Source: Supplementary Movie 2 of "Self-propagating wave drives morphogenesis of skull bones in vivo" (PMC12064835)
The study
The authors culture whole skull caps (epidermis, paired frontal and parietal bones, meninges) cut from mouse embryos, film the osteoblasts of the frontal bone, measure tissue stiffness and collagen, and build a physical model of the tissue.

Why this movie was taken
It is part of the basic description of the frontal bone in untreated explants. The skull cap is from an Osx1-GFP::Cre embryo at E13.75. The reporter is a GFP::Cre fusion protein made in osteoblasts and seen in their nuclei; its signal increases as osteoblasts mature. The undifferentiated mesenchyme beyond the bone's edge (the osteogenic front) is unlabelled. The single panel appears to be shown in inverted grey, so darker means more GFP; it is probably a maximum projection. Printed clock 0 to 560 min, about 10 min per step if evenly spaced (some frames are repeats). Scale bar 100 µm. The microscope used for this movie is not stated.

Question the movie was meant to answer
What do the labelled osteoblasts and the edge of the labelled region do over time in a cultured skull cap?

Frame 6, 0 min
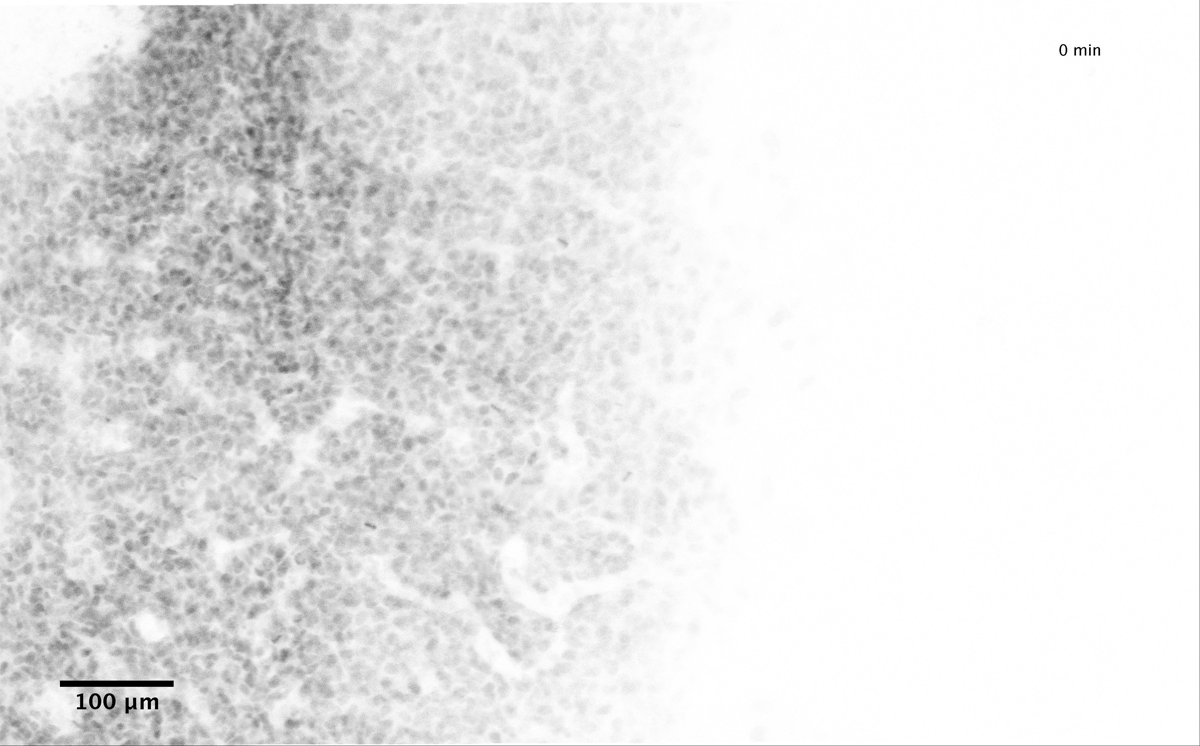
The frontal bone at E13.75 is a thin, crowded sheet of osteoblasts between epidermis and meninges. Osteoblasts differentiate from mesenchyme, lay down collagen-rich matrix and later mineralise it, while the bone's edge, the osteogenic front, advances over the skull toward the apex. The front could advance by several routes: proliferation in the bone pushing cells outward, osteoblasts migrating, mesenchymal cells at the margin switching on Osx1, or differences in tissue stiffness biasing where cells move. This movie follows labelled nuclei and the edge in an untreated explant, but a reporter boundary can move by cell displacement or by new expression, so nuclei must be tracked to tell these apart.

At the start, differentiation is already graded. Osx1-GFP::Cre is strongest in tightly packed nuclei deep in the bone and fades toward the front, where nuclei become faint and seem sparser over roughly 100 µm, so the front is a transition zone rather than a sharp border. The mesenchyme beyond is present but unlabelled. Branching GFP-free channels between the osteoblasts are probably blood vessels. A few intense bars about 10 µm long look like metaphase plates, with the fusion protein probably retained on condensed chromosomes, which would mean that osteoblasts within the bone are dividing. One frame says nothing about motion.

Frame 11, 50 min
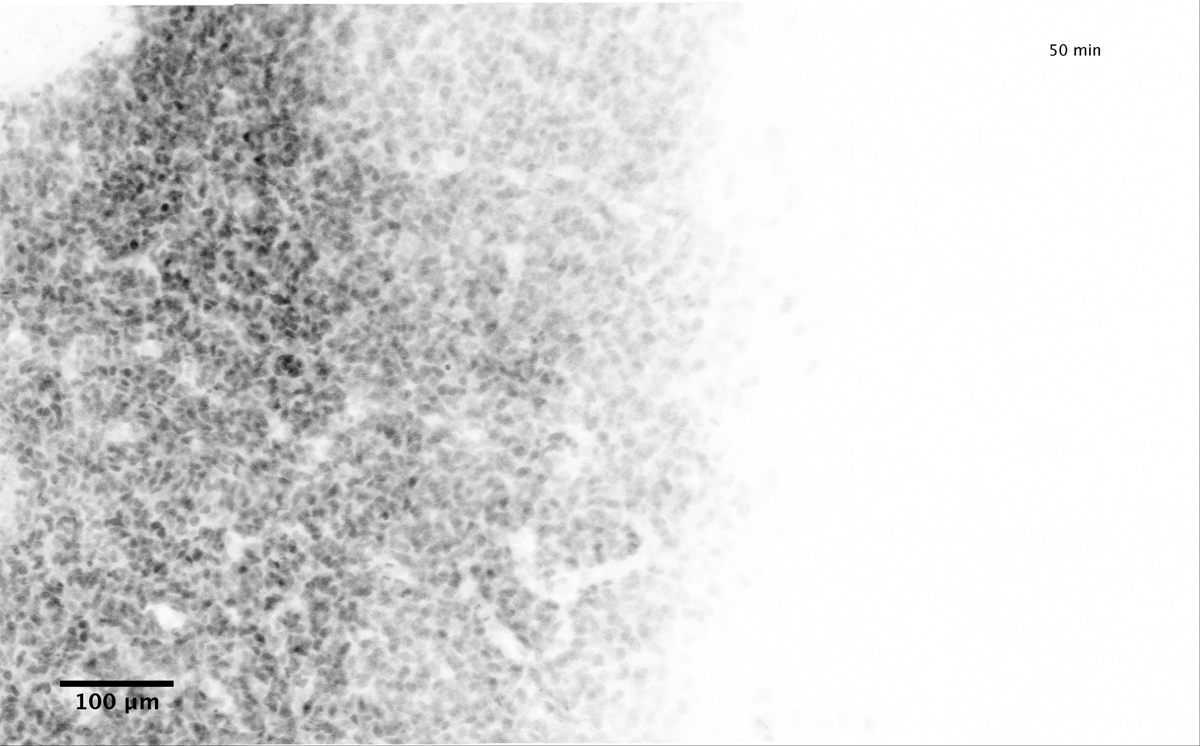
The osteoblasts gain Osx1-GFP::Cre signal almost everywhere over these 50 minutes: about 1.6-1.8-fold in the lower bone and 1.3-2-fold at the margin, but only about 1.1-1.3-fold in the upper bone between the strongest region and the front. Relative contrast between nuclei and background hardly changes, so settling into focus explains little. The rise is fast for maturation alone; recovery after transfer or a change in illumination could contribute.

The sheet deforms as it starts to move. In the lower bone, deep osteoblasts move 11-15 µm toward the front while the forked channel and marginal nuclei move only 6-9 µm, so this part is squeezed and its projected area falls about 5%. In the upper bone, deep osteoblasts stay put or slip back by up to about 4 µm while those near the front move about 15 µm, so this part is stretched. Several channels narrow, probably as neighbouring cells close in, though unperfused vessels could also collapse. The labelled edge looks farther out, but much of that is faint nuclei brightening.

The compact bars disappear within 10-20 minutes and others appear elsewhere, as expected of metaphase plates, which supports ongoing division. A few small, intensely labelled round nuclei also appear, and some persist; these may be dying cells with condensed chromatin.

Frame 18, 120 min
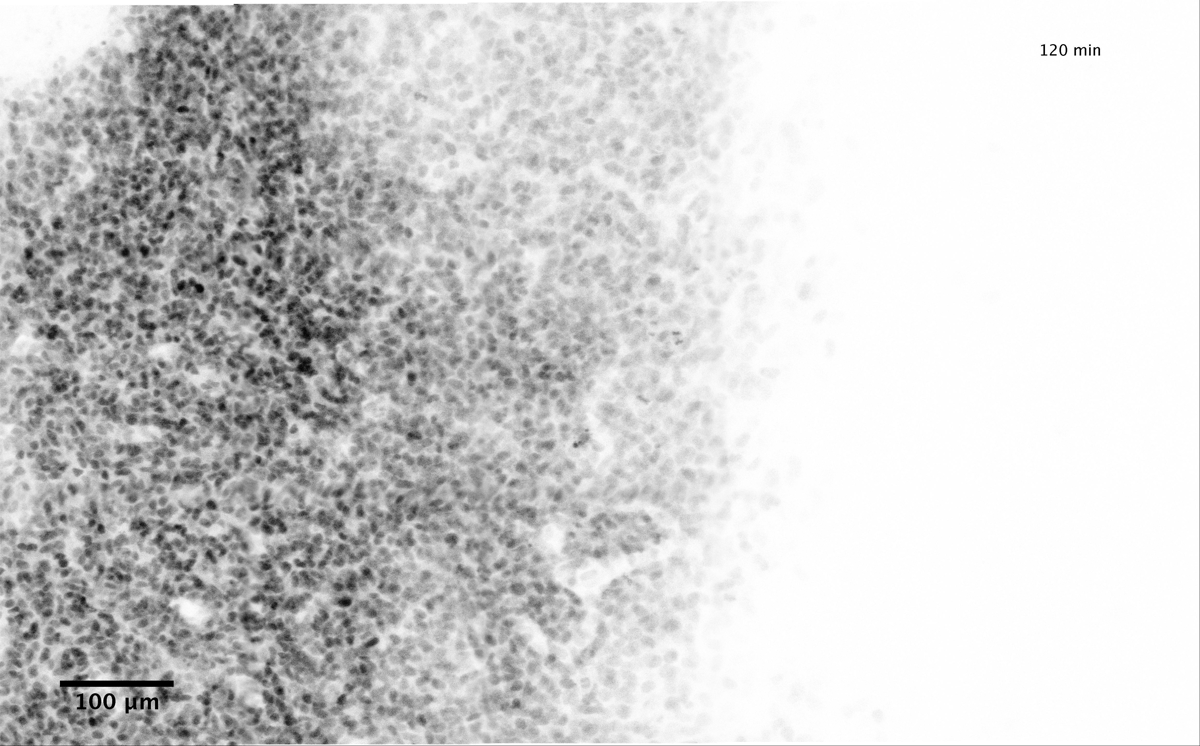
The osteoblast sheet now moves fastest, about 18 µm per hour at its margin, and the leading region moves with it. Over 70 minutes, deep osteoblasts in the lower bone move 20-24 µm toward the front, the forked channel about 24 µm and marginal nuclei 19-23 µm, while the upper deep region moves only 3-8 µm. The labelled edge advances about 20 µm once general brightening is allowed for, so displacement accounts for essentially all of its shift and new Osx1 expression is not needed to explain it. Marginal tissue also slides about 9 µm along the front. The lower bone travels almost as a unit while the upper bone continues to stretch between its slow deep part and its front; with the mesenchyme unlabelled, drift of the whole explant cannot be excluded.

Osx1-GFP::Cre signal rises again, unevenly in time, with a dip around 70 min and slightly crisper nuclei by 120 min. It rises proportionally more in faint marginal nuclei (about 1.4-2-fold) than in the deep lower bone (about 1.2-1.4-fold), which a change in illumination alone would not do, so maturation near the front may contribute.

Closely paired bars near the front look like separating anaphase chromosomes, suggesting that weakly labelled osteoblasts also divide. Some gaps shrink while a curved one near the front becomes clearer, so closure is not general.

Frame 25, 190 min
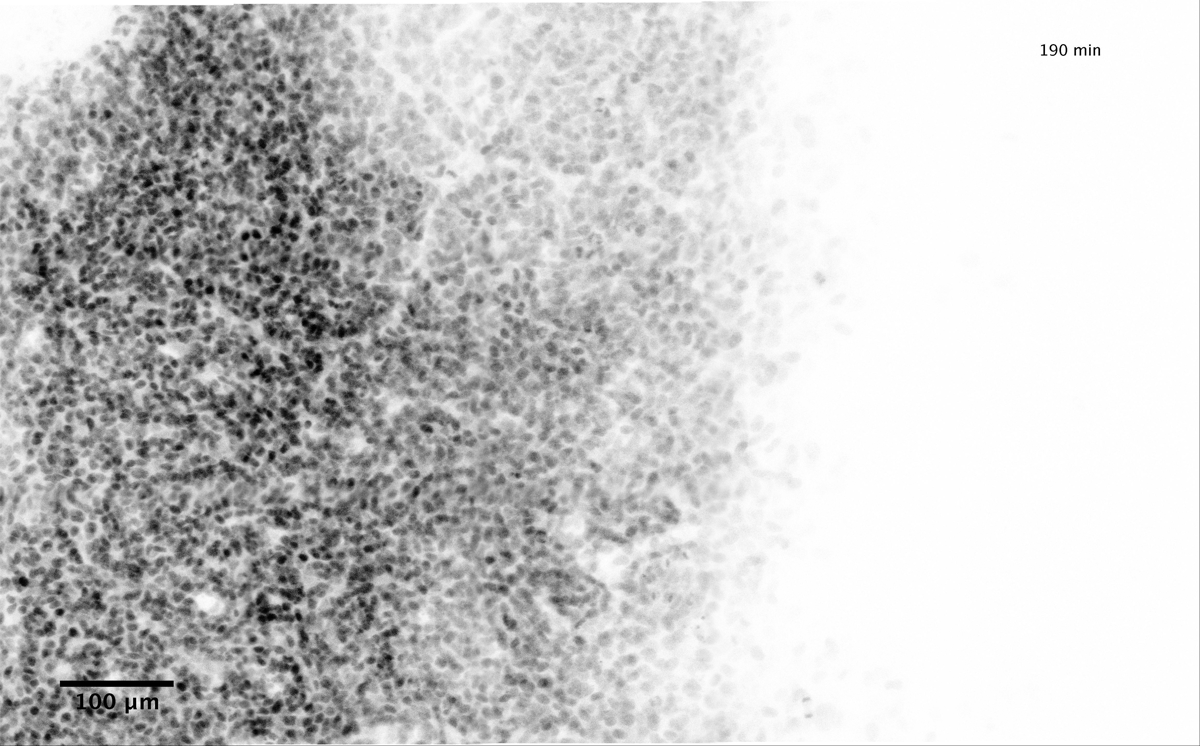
The osteoblast sheet keeps moving toward the front, and the lower bone now lengthens along that direction as the upper bone has done from the start. Deep osteoblasts in the lower bone move about 12-15 µm in 70 minutes, whereas the forked channel moves about 19 µm, marginal nuclei 16-18 µm and the labelled edge roughly 20 µm. Displacement therefore accounts for most of the edge's advance. Uniform drift alone cannot explain the unequal motion, though it could add to it. The lower bone lengthens outward while shortening along the front, so its projected area does not grow; it changes shape rather than simply spreading.

In the upper bone, a thin GFP-poor seam emerges from about 150 min between strongly and weakly labelled osteoblasts. It lies in the band where the sheet is being pulled out between its slow deep part and its front, so cells may be parting there, although a vessel or a structure entering the sampled depth would look similar. The forked channel narrows and the curved gap near the front largely fades, so spaces are being remodelled both ways.

Deep nuclei gain a little more Osx1-GFP::Cre signal and marginal nuclei proportionally more, consistent with maturation. Paired compact bars, including one pair among the faintest marginal nuclei, suggest division extends to the front.

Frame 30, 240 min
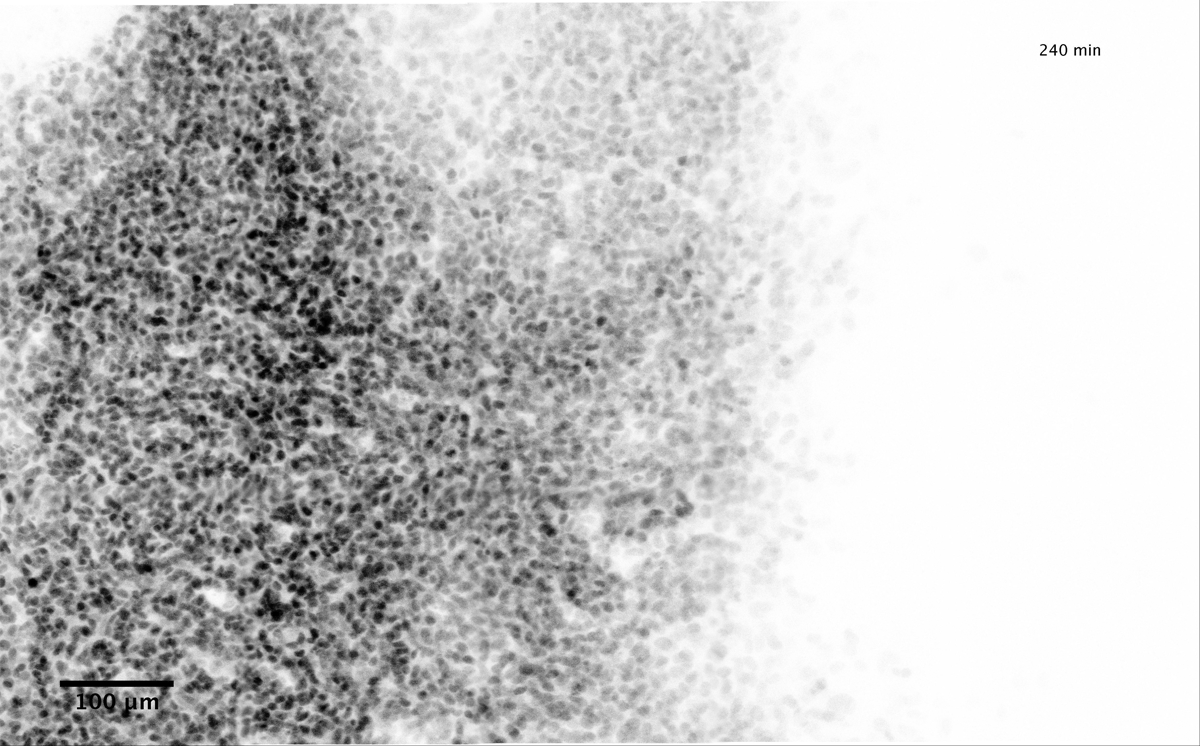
The osteoblast sheet keeps advancing at about its earlier pace, and its front still outpaces its interior. Over 50 minutes, deep osteoblasts in the lower bone move roughly 8-10 µm, the forked channel 12-14 µm, marginal nuclei about 13 µm and the labelled edge about 15-20 µm. This sustained difference supports stretching along the direction of advance, although division, rearrangement and explant spreading remain possible causes. More faint nuclei become visible beyond the old edge; most have been carried there, but rising Osx1-GFP::Cre could reveal others.

The upper seam between strongly and weakly labelled osteoblasts persists, a little fainter by 230-240 min but still traceable, so it is a lasting feature of the stretching upper bone rather than a flicker. The forked channel's front-facing arm loses contrast at about the same time, leaving a clearer pocket at its base. Neighbouring cells may be closing this arm, or nuclei at another depth may have moved across it in projection.

Beyond the dense edge, a compact faintly labelled figure at 190 min resolves into a pair by 200 min, consistent with anaphase and supporting division at the margin.

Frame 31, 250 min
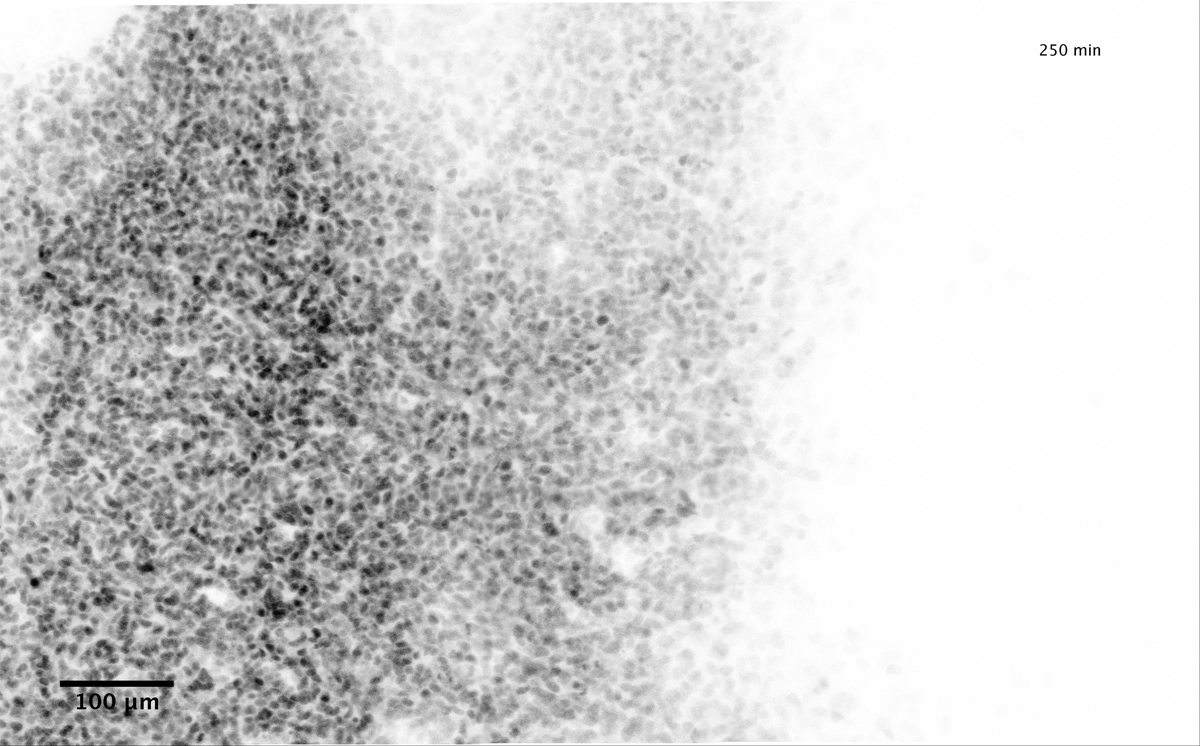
The osteoblasts almost certainly did not lose their differentiated state here, although Osx1-GFP::Cre signal drops by about a fifth across the whole bone in 10 minutes. GFP fusion proteins usually turn over more slowly than this, and a real loss would be unlikely to strike mature and immature cells together. Strongly and weakly labelled regions fall by nearly the same fraction, so the maturation gradient persists, and nuclei stay as crisp as before. A step change in illumination, detection or display therefore fits better than a focus change. It means that absolute signal cannot be compared across this step, but differences between regions still can.

The sheet itself moves only about 1-2 µm, as the earlier advance predicts for one step. Marginal nuclei fade in place, so the front has not retreated, and the seam in the upper bone is still present. One intense, round nucleus deep in the lower bone persists despite the dimming, perhaps a dying cell with condensed chromatin.

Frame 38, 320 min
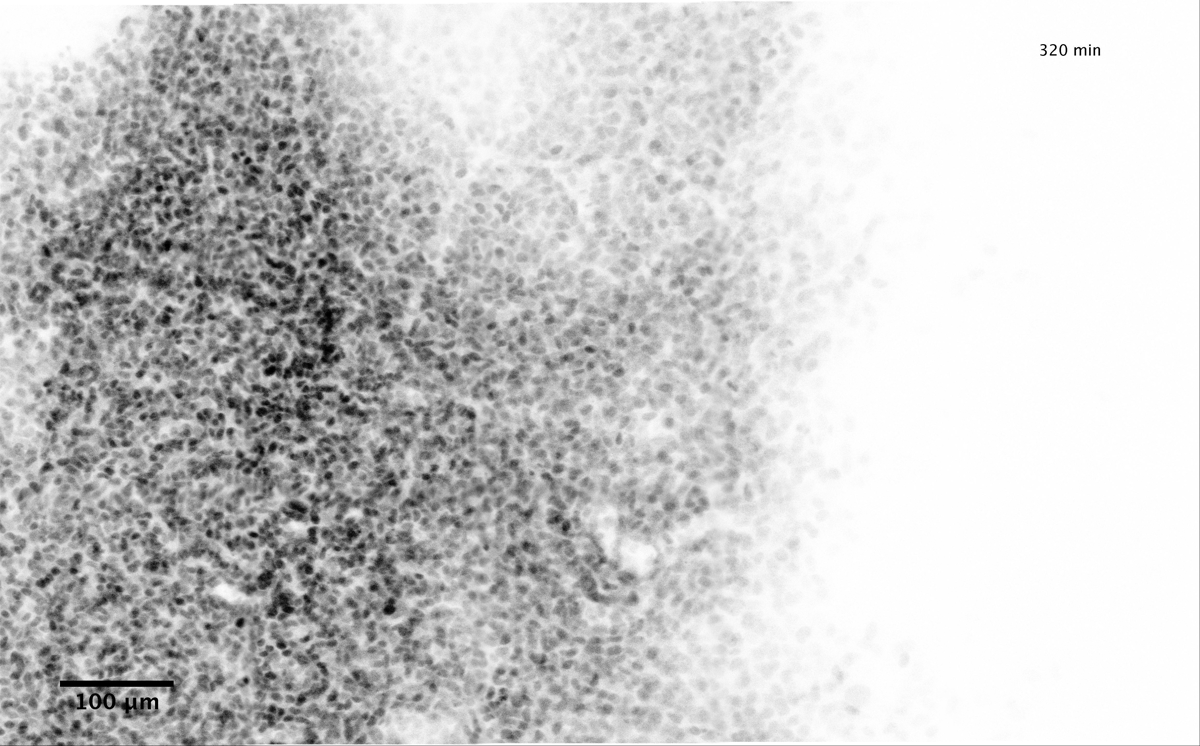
The osteoblast sheet slows but still moves toward the front, and the front still outruns the interior. Over 70 minutes, deep osteoblasts in the lower bone move about 7-9 µm, the forked channel about 11 µm, marginal nuclei 12-16 µm and the labelled edge 16-20 µm. Interior and margin have both slowed, to roughly 60-75% of their earlier pace, so the outward stretching continues more slowly. The explant may be settling or internal forces relaxing; this interval cannot separate these.

The forked channel's front-facing arm clears again from about 260-280 min, which favours nuclei passing across it at another depth over permanent closure. Osx1-GFP::Cre rises again smoothly, by about 10-20% in the deep lower bone but 20-40% in many marginal nuclei, so osteoblasts near the front gain reporter faster than mature ones. The pale wedge in the upper bone does not share this rise. It lies where the sheet has been stretched most, so it may be thinned, sparser tissue, or a slope leaving the sampled depth.

The intense round nucleus persists to about 310 min, then is no longer evident, through clearance of a dying cell or loss from focus. Another, elsewhere in the deep bone, persists from about 290 min.

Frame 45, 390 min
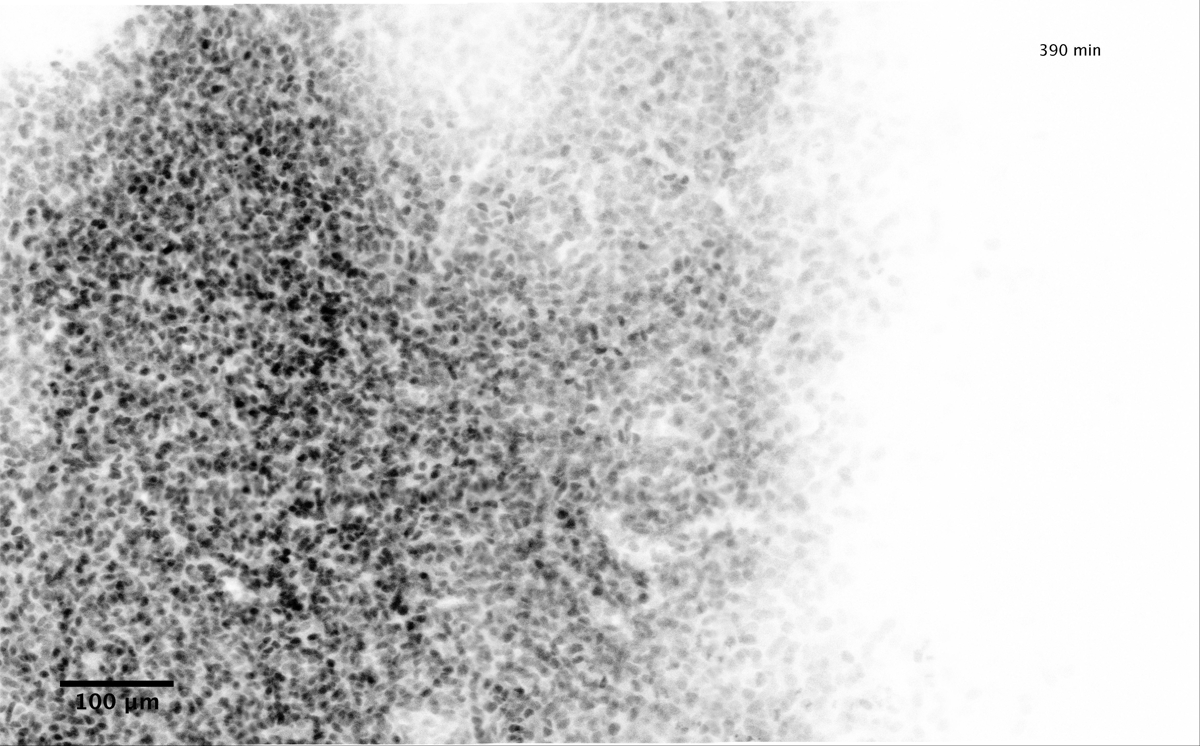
The osteoblast sheet continues its slow movement toward the front, with its margin moving about twice as far as its deep interior. Over 70 minutes, deep osteoblasts in the lower bone move about 5-7 µm and the forked channel 6-8 µm, whereas marginal nuclei move 10-14 µm and the labelled edge roughly 18-20 µm. Outward stretching therefore continues. The edge now advances farther than the nuclei just behind it, and new faint nuclei become visible ahead of them, so rising Osx1-GFP::Cre at the margin probably adds to displacement.

The forked channel's pocket loses contrast and looks narrower by 390 min, and its front-facing arm becomes patchy. Deep in the lower bone, a small gap beside a tightening cluster of strongly labelled nuclei shrinks between about 350 and 390 min. Osteoblasts are probably crowding into these spaces, although the arm has faded and returned before. The seam in the upper bone remains visible, running from the tip of the pale wedge.

Osx1-GFP::Cre rises only slightly in deep nuclei but by about 20-40% in marginal ones. This is what maturation of the youngest osteoblasts would produce, and a uniform change in illumination would not.

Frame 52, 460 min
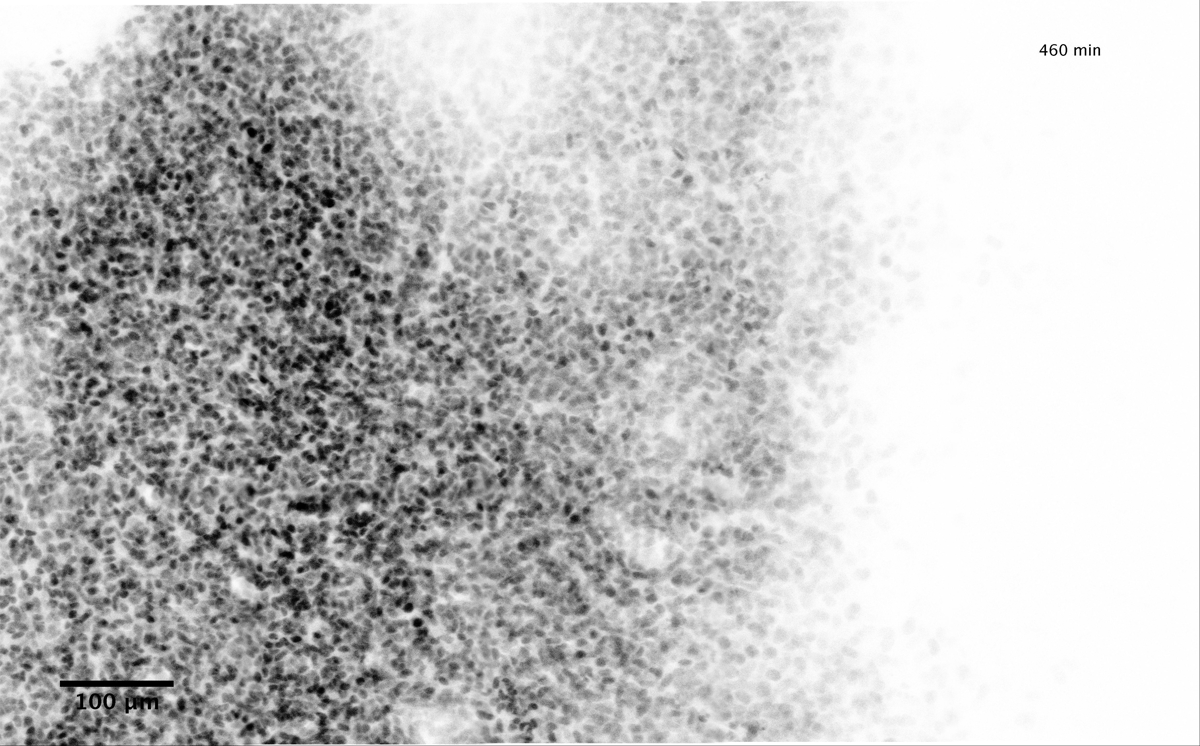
The osteoblast sheet still creeps toward the front, and its margin still outruns its interior. Over 70 minutes, deep osteoblasts in the lower bone move about 4-6 µm and the forked channel's pocket 6-8 µm, while marginal nuclei move 9-13 µm and the labelled edge roughly 15-20 µm. Stretching therefore persists as the whole sheet slows. The extra advance of the edge and the continued appearance of faint nuclei ahead of the tracked margin suggest that newly detectable Osx1-GFP::Cre adds to displacement there, though some of these nuclei could be daughters of division.

Osx1-GFP::Cre is nearly level in deep nuclei until 430 min, falls about 8% almost equally in bright and dim regions at 440 min, then recovers by about 470 min levels of trend without loss of nuclear crispness. This brief step looks like a change in illumination or detection, not a reversal of maturation.

Deep in the bone, the cluster of intensely labelled nuclei persists and becomes elongated along the direction of advance. These osteoblasts may be compacted beside a gap, or overlap in projection. Two adjacent round, intense nuclei also persist; they could be dying cells or daughters after division.

